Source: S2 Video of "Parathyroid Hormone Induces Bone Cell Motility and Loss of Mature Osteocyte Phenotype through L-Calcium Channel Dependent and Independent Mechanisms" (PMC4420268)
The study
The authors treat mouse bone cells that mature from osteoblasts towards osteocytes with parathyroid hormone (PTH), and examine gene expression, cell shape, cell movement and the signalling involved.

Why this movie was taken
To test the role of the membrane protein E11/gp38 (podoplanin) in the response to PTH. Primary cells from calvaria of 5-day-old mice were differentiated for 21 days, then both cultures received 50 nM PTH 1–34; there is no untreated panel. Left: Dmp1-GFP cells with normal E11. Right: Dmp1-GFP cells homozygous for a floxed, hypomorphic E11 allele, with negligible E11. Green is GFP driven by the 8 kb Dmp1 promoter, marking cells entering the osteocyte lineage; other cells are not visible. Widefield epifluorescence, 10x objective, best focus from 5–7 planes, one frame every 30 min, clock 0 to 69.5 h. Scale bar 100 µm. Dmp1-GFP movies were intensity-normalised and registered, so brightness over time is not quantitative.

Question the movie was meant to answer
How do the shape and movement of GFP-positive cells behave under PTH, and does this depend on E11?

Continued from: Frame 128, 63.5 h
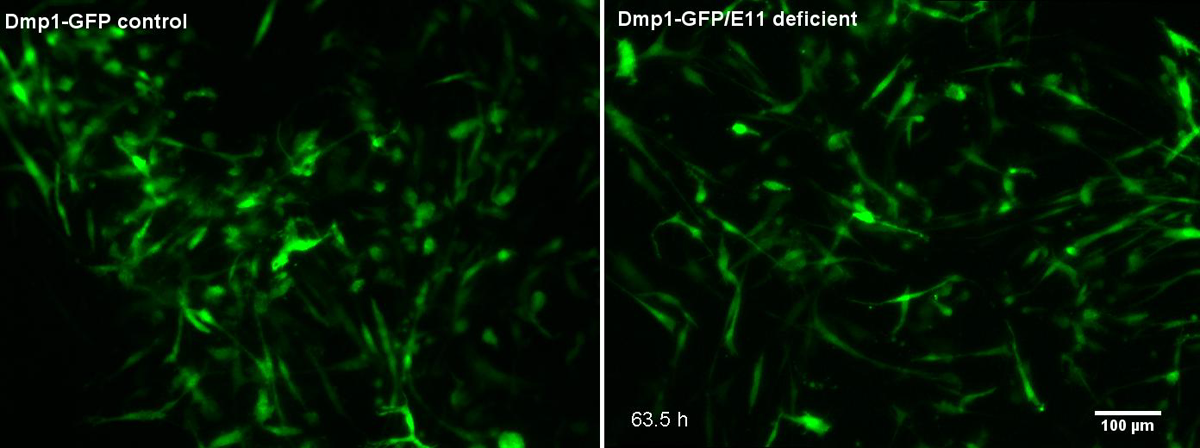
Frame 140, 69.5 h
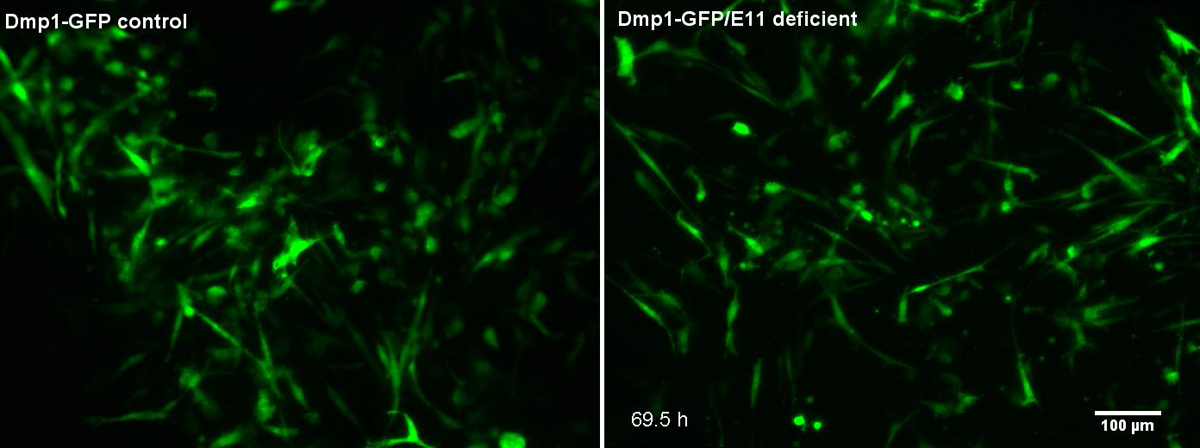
E11-deficient cells are still crawling at the end, while others nearby are probably dying. In the aligned group, a plump cell stretches toward its neighbour until their signals run together at 66.5 to 67.5 h. By 69.5 h the cytoplasm lies nearly 100 µm farther along that line with a thin tail behind, fitting rear contraction after extension, although overlap blurs identity. A bright spindle extends thin processes, then shifts its body about 50 µm, mostly between 67.5 and 68.5 h. Migration thus persists without normal E11.

The cell that gathered at 63.5 h breaks into separate beads, so the beaded process I read as leading protrusion was probably early fragmentation. A broad cell at the lower edge becomes two balls with smaller bodies by 67.5 h, favouring death over division. The long-standing ball turns oval but compacts again, so its re-attachment is incomplete.

In control, a straight spindle lengthens beyond 100 µm, while the jagged mass pulls in its arms. Both genotypes remodel and move; any difference in degree needs tracking, and PTH's contribution needs untreated cells.

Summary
Cells on the osteoblast-to-osteocyte path change shape and travel by making and breaking adhesions while actomyosin contracts. PTH is known to act through PTH1R, largely via cAMP–PKA, and can reorganise actin. E11 was tested as a possible link from the membrane to that cytoskeleton. At 0 h both cultures have Dmp1-GFP-positive cells, so commitment does not need normal E11; many are broad, polygonal or fringed with short processes. Control cells begin tapering by about 5.5 h, and by 19 h slender spindles are common in both cultures. Some E11-deficient cells taper only after 11.5 h or at 28–29.5 h. Elongation then alternates with retraction, crowding and crawling. Between about 20 and 35 h cells of both genotypes round up, a few probably dividing, and between about 32 and 43 h several respread in both. A control cell probably moves about 200 µm along neighbours from 36 to 38 h; an E11-deficient spindle crawls about 120 µm from 39.5 to 42 h, and others crawl after 54.5 h. Other cells bead or fragment from about 42 h, probably dying, in both genotypes.

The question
The movie answers partly. In PTH, broad or spiky cells become elongated and many are motile, and neither behaviour requires normal E11. In a rough count of GFP-positive objects, the share more than three times longer than wide rises from about 3% to 20–24% in control and from about 10% to 40% in E11-deficient cells by 45–55 h, so elongation is at least as evident without normal E11. Crowded cells merge in such a count and sharpness improves with time, and starting shapes and densities differ, so the difference in degree is unresolved with one field per genotype. PTH's own contribution cannot be judged here without untreated primary cultures. In a companion movie of IDG-SW3 bone cells, the same share stays near 3–7% with vehicle and rises from about 6% to 15% with PTH, which makes a PTH effect plausible. Residual E11 from the hypomorphic allele could still act. Tracking speed and elongation in replicate, treated and untreated cultures would settle this.

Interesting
1. Reversible rounding in both genotypes: a control spindle becomes a ball by 29 h and is a slim rod again by 39.5 h. An E11-deficient ball formed by 34.5 h is elongated by 39 h, and another flattens at 43 h, while a later one protrudes but compacts again. This suggests temporary adhesion loss that does not need normal E11 to reverse; I am confident for these cells. Two balls from one control cell, with nearly equal halves, each respread, by 32.5 and 41 h, so some rounding may be division with slow re-attachment. Scoring many cells with labelled paxillin, a nuclear marker and a caspase reporter would separate these.

2. Collective alignment: E11-deficient spindles form near-parallel streams at 35.5–49 h, looser by 69.5 h. Cells may follow collagen or one another. The pattern is clear, its cause a guess, and control has smaller bundles. Collagen imaging, orientation analysis and seeding on patterned matrix could separate these causes.

3. A lasting gap: the ring-shaped control cell or cell group is ringed at 0 h, has its gap covered at 19 h as a neighbour crowds in, shows it again from 21 to about 60 h, and opens by 62.5 h when its thin arm is lost. It may be wrapped around matrix or an unlabelled cell; confidence is low. Confocal imaging with membrane, nuclear and mineral labels would show which.

